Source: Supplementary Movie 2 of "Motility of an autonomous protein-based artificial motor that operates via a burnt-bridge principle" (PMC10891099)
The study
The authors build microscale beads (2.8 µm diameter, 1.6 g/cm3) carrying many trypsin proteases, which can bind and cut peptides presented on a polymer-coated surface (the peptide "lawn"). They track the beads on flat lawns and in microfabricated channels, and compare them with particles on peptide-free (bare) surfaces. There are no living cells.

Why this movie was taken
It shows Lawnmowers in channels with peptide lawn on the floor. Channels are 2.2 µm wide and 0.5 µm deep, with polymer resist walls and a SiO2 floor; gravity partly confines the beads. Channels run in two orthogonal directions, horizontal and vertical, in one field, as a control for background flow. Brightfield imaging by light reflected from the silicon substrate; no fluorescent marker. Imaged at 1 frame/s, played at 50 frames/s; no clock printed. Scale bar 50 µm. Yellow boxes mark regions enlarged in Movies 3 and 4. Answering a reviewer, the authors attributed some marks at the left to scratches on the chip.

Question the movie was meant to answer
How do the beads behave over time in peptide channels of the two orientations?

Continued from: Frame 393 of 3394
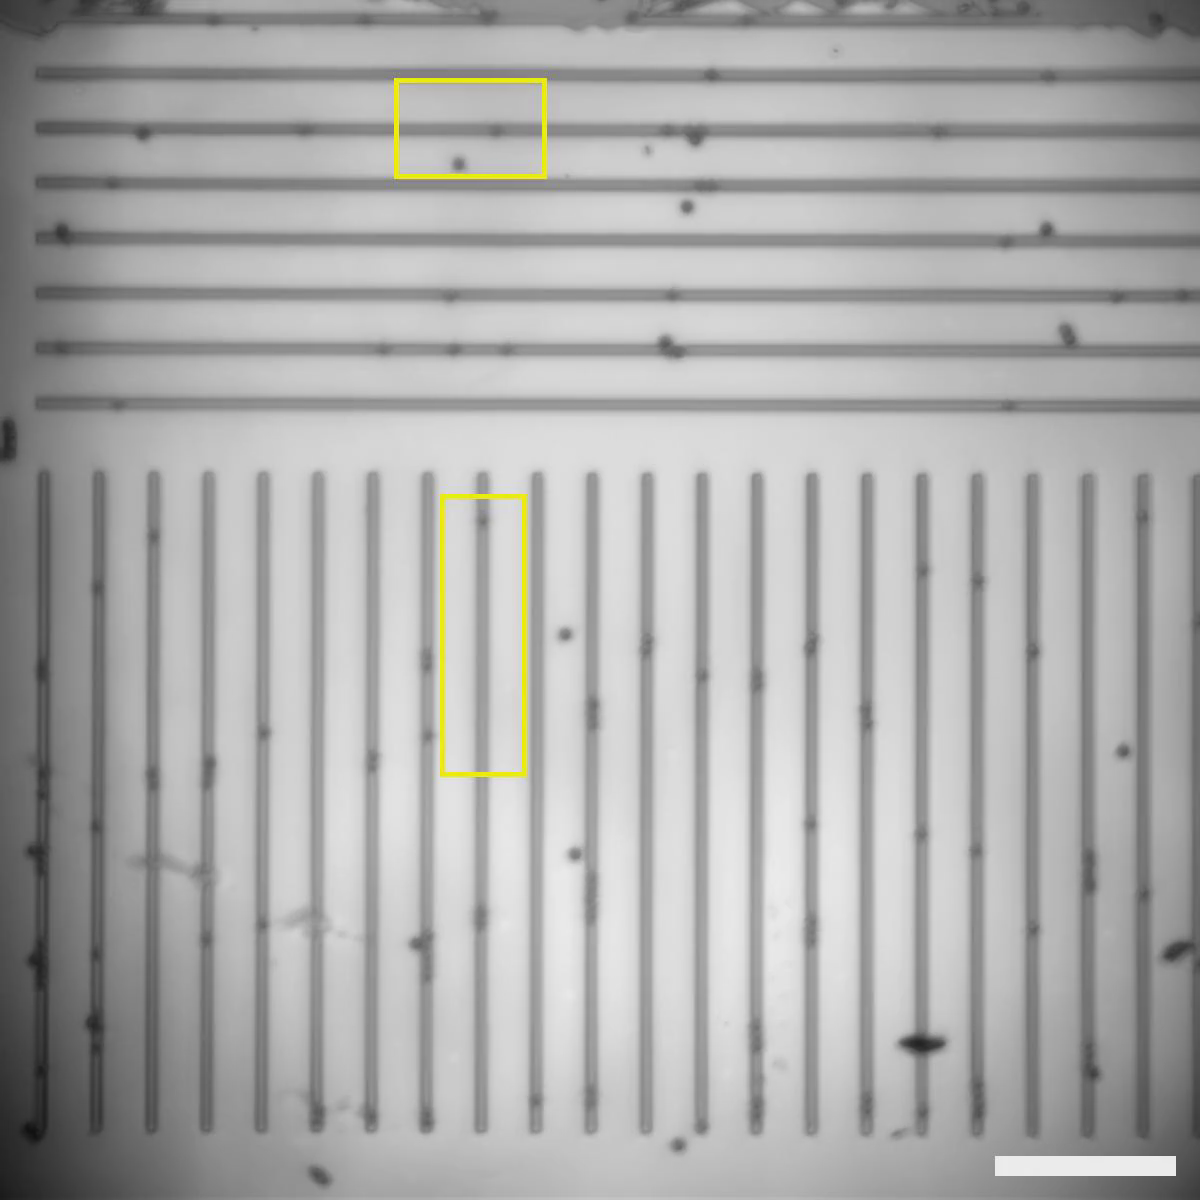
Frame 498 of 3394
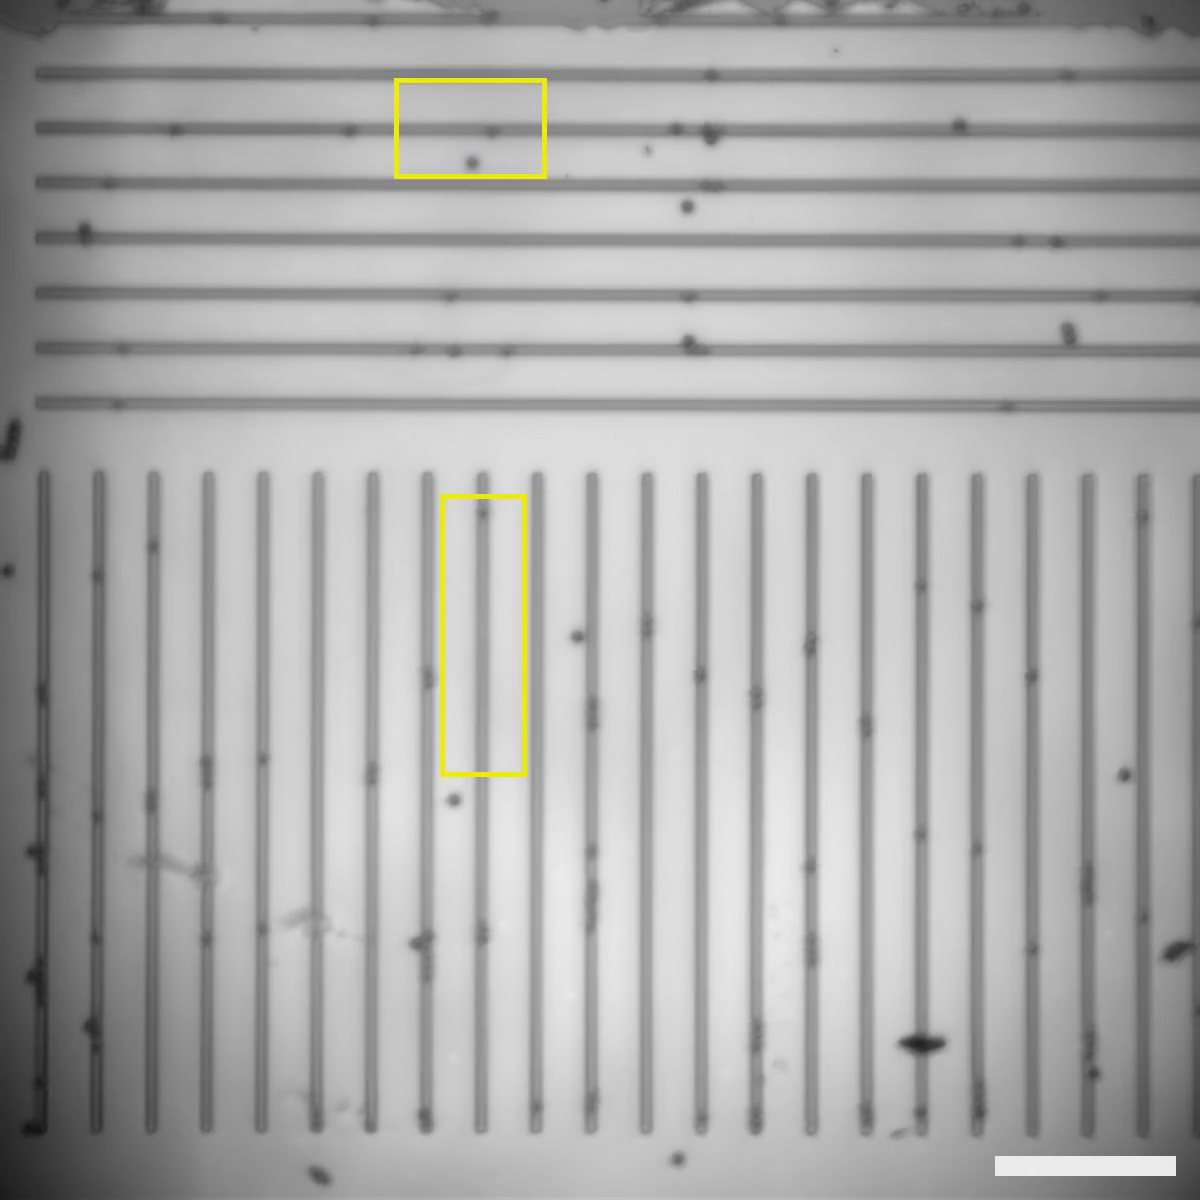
A common rightward and downward bias returns, so drift or tilt probably powers part of the transport. In the horizontal channels most moving beads go right, and in the vertical ones most shift down by about 4–8 µm, one by 12 µm. An escapee on peptide-free resist goes the same way, about 20 µm in total, after climbing out of the channel left of the boxed one within about 18 s.

Attachment seems to decide who responds. The bead that stopped in the boxed horizontal channel now holds its place to within about 0.3 µm, which is true arrest, since a free neighbour wanders several micrometres in the same time. In the second-lowest channel one Lawnmower advances about 17 µm and another 9 µm; of the beads ahead, one jitters without net gain and one is completely fixed. Last interval's runner, in the lowest channel, shows almost no net progress.

Exceptions persist: one horizontal bead goes about 5 µm left, and three beads in one left-hand vertical channel shift up 2–5 µm. The boxed vertical bead climbs about 4–5 µm and gives back about half, again resembling diffusion. At least three beads drop into channels, and one upper horizontal bead appears to rise onto its lip.

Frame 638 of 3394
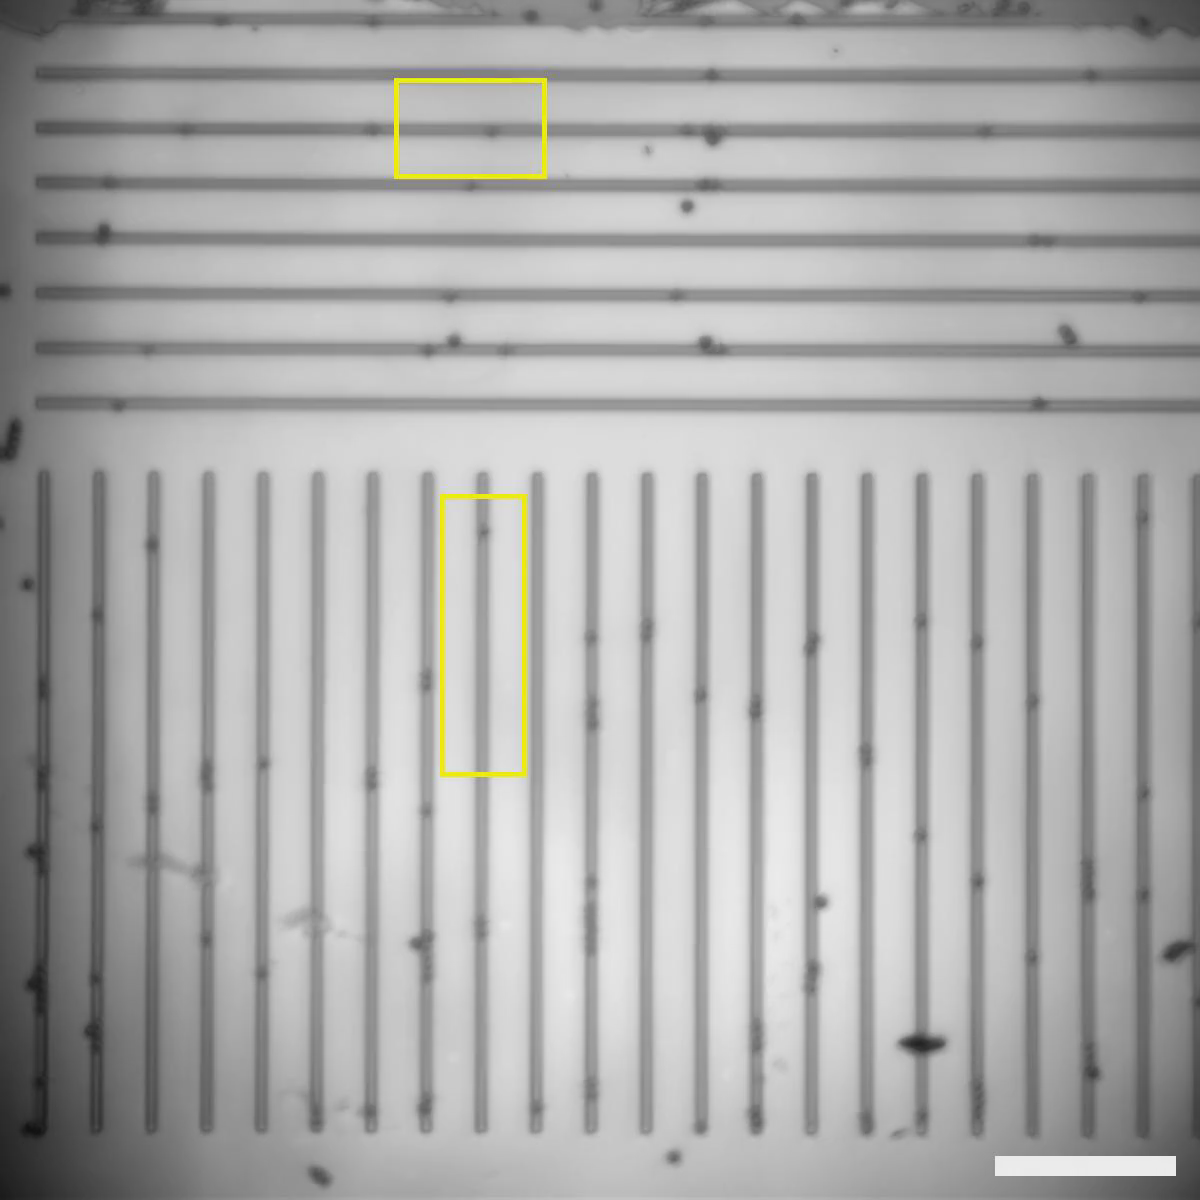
Shared drift now probably carries most of the visible transport, with attachment deciding which Lawnmowers follow it. Nearly all clearly moving beads in vertical channels go down, several by 9–13 µm, while those that are free would typically diffuse about 5 µm. Those in horizontal channels mostly go right, by 3–11 µm. Both fit one diagonal push projected onto each channel axis, whereas independent burnt-bridge motors should choose either direction. Clusters, which should diffuse less, also advance, by about 2–10 µm.

Arrest spreads at the same time. In the boxed horizontal channel a second bead, upstream of the one already locked, has been moving right and stops abruptly about half a minute into this interval, with open track ahead of it. Obstruction cannot explain that; many trypsin–peptide bonds or nonspecific sticking could. In one right-of-centre vertical channel, a bead descends about 10 µm while another lower down does not move.

Exceptions remain: one far-right bead climbs about 7 µm and a horizontal bead goes about 4 µm left. The boxed vertical bead ends about 5 µm lower. At least four resist beads settle into channels, including one that first lingered near a lip. Two others climb out, one vertical and one horizontal.

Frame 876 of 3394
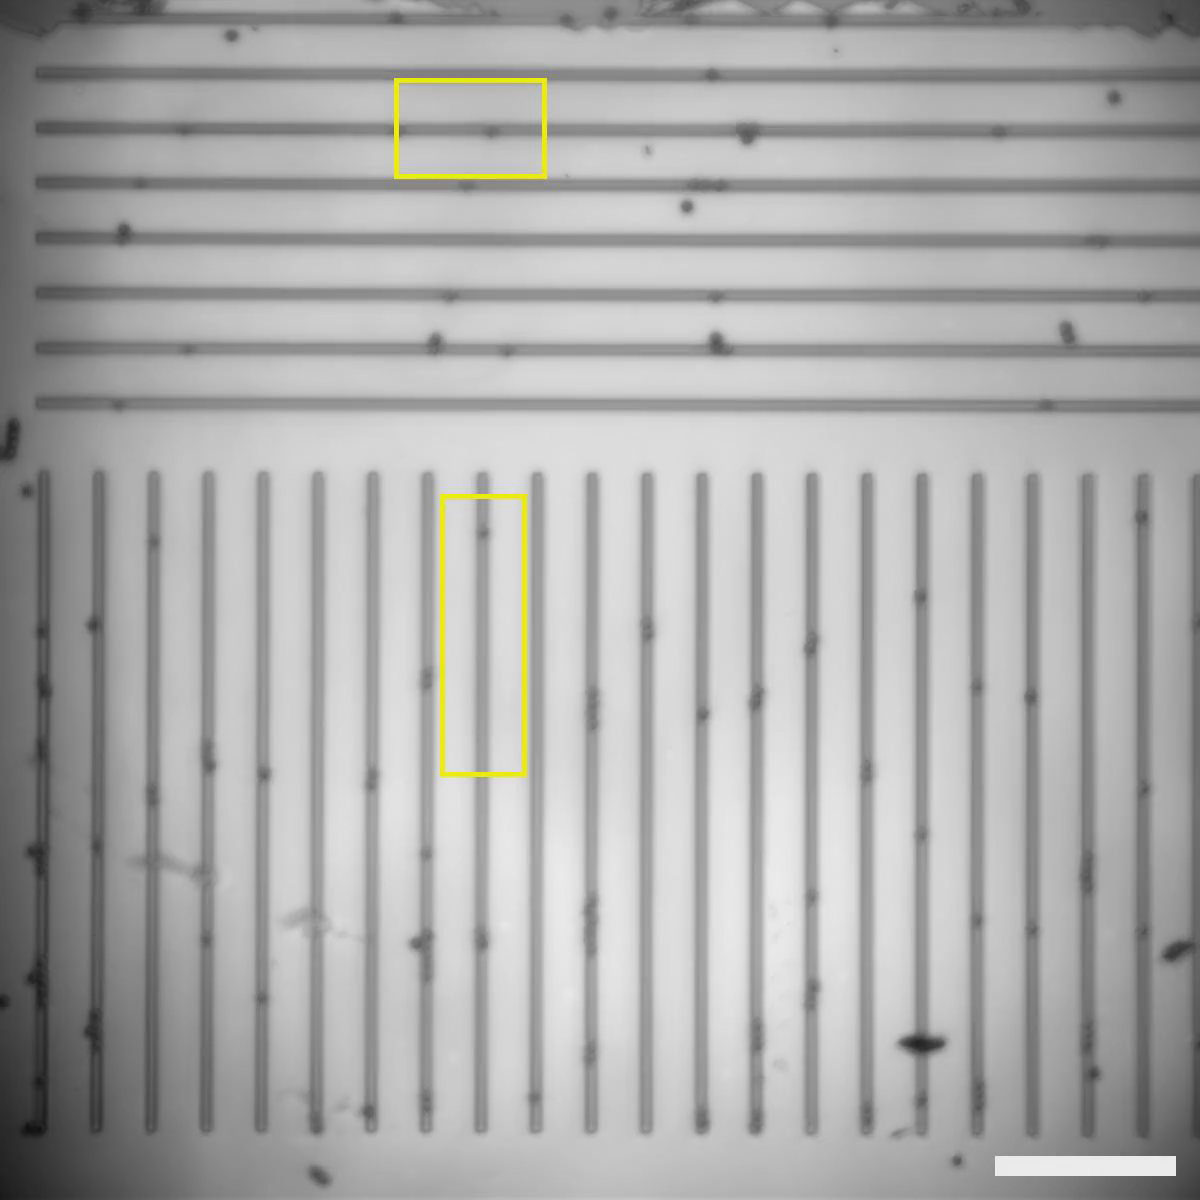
The push now looks stronger along the horizontal channels than the vertical ones. In horizontal channels nearly every clear net move goes right: several Lawnmowers advance 7–12 µm and an adjacent pair travels about 15 µm together, against roughly 6 µm expected from diffusion over 238 s. Vertical channels still favour downward runs, up to 12–16 µm, but some beads climb 5–10 µm. Drift probably persists mainly rightward, with diffusion or cleavage-rectified steps adding to vertical motion.

Two kinds of standstill can now be told apart. The upper bead in the boxed vertical channel dips about 3 µm, rises about 5 µm and returns to its start, so it is free but goes nowhere. A bead reaching the left edge of the boxed horizontal region and one in a left-hand vertical channel instead advance some 8–12 µm and then freeze. The first has open track ahead; the second settles against a stationary chain, so jamming is likely.

Exchange continues. A bead trailing a cluster climbs out, crosses about 15 µm of bare resist and joins a pair in the next channel. Another emerges and re-enters its own channel about two minutes later, one upper-channel bead reaches resist, and a central resist bead drops into a vertical channel.

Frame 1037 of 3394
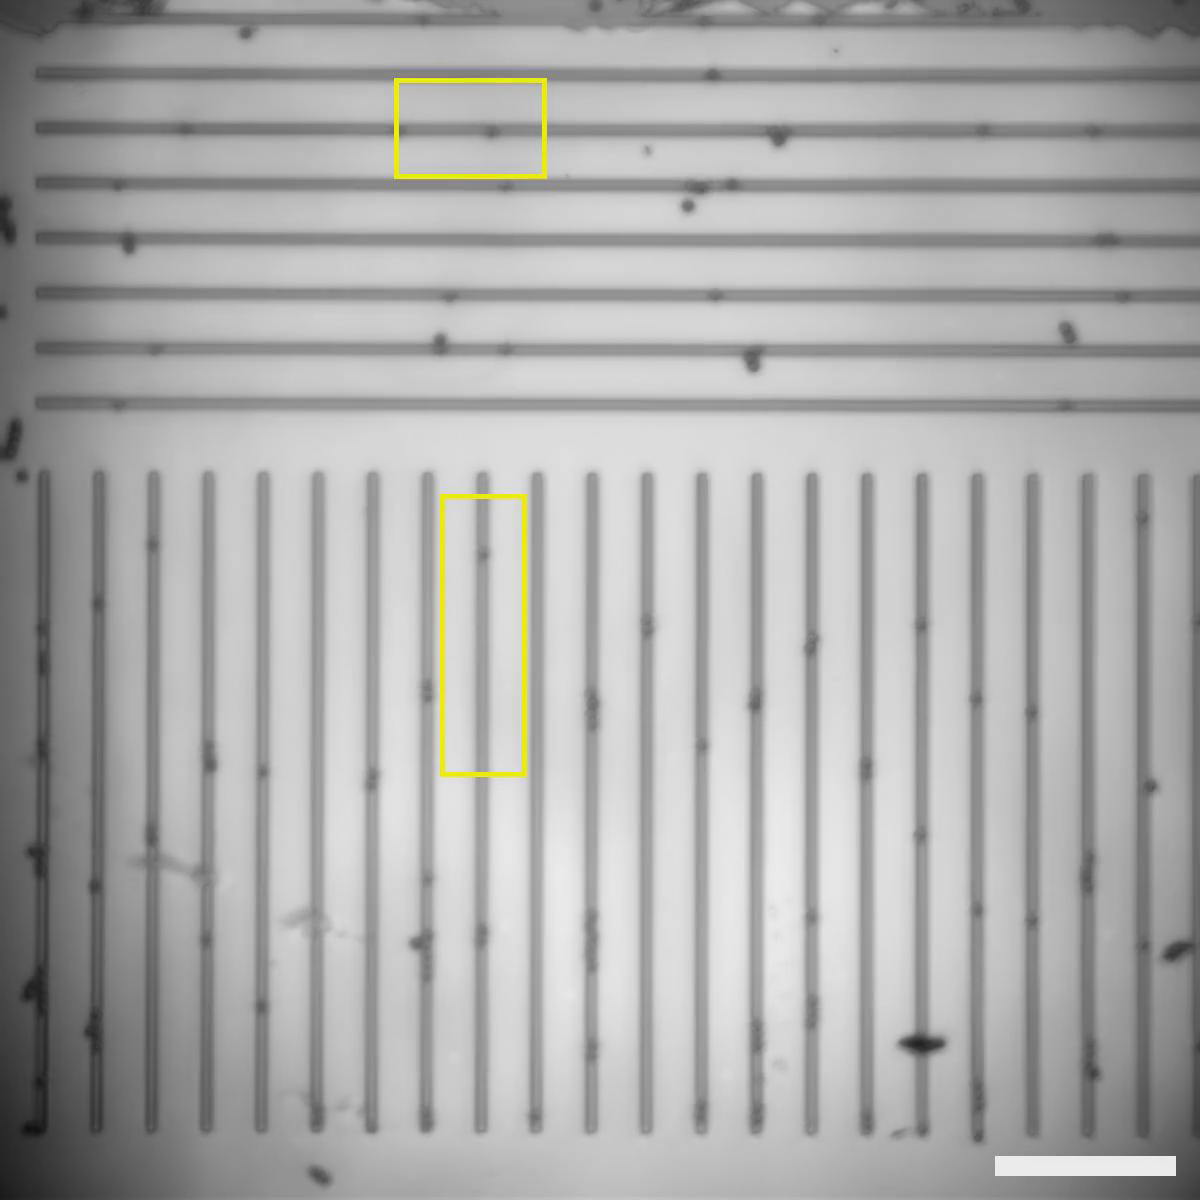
The Lawnmowers no longer share one direction in the horizontal channels, so steady rightward drift cannot explain all their motion. Four single beads move left by about 2–9 µm, against roughly 5 µm expected from diffusion alone over 161 s, while another single bead runs about 11 µm right. Free diffusion on a weak rightward drift would give both signs; cleavage-rectified stepping is possible but not required.

Clusters still go right: one in the boxed channel advances about 9 µm, while a lower one travels about 10 µm as it pivots across its channel and ends on the far resist. Their protruding beads probably catch more flow and keep less contact with the lawn.

Vertical runs remain mainly downward, up to about 10–12 µm, including roughly 6 µm by the boxed bead. A left-hand bead climbs about 5 µm as a channel-mate descends about 10 µm, so the push is not uniform in effect. Many neighbours stay still, and the beads that froze earlier have not moved.

An upper-right resist bead drops into the boxed horizontal channel; a far-right vertical-channel bead rises onto its lip.

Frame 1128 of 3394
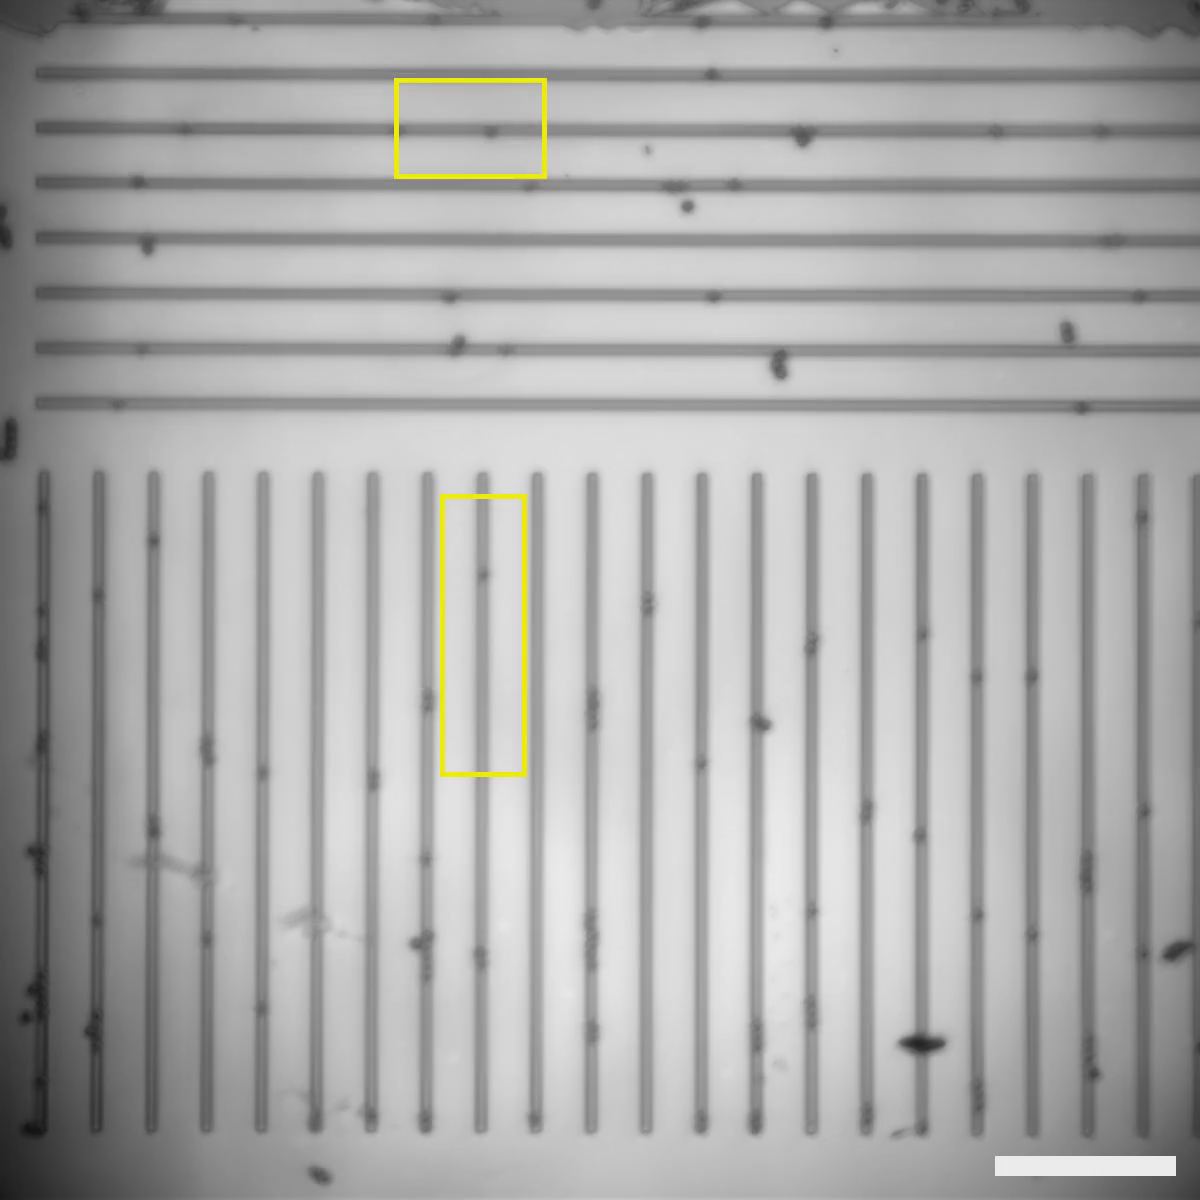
Orientation still matters: rightward drift probably continues, but vertical motion has become nearly balanced. Protruding clusters show the drift best, with four in horizontal channels advancing by up to about 8 µm. Most single beads that clearly move there also go right, by 2–7 µm. One single bead goes left, as does a pair now lying flatter in its channel; deeper contact with lawn or walls may shield it from flow. The pivoted cluster that leads this drift comes to a halt near the end, partly on resist, where sticking is at least as likely as peptide bonds.

In vertical channels, several Lawnmowers descend 5–11 µm while at least five climb 5–10 µm, against roughly 4 µm expected from diffusion. Among dozens of beads a few such excursions are expected by chance, so weak attachment is enough and rectified stepping is not needed. The boxed bead descends about 8 µm in small steps with short waits. This extends its previous descent without retracing, which fits burnt-bridge bias better than its earlier reversals did, but remains compatible with drift.

The far-right lip bead returns to its channel, a resist bead probably enters the leftmost one, and a right-of-centre bead shifts onto its lip.

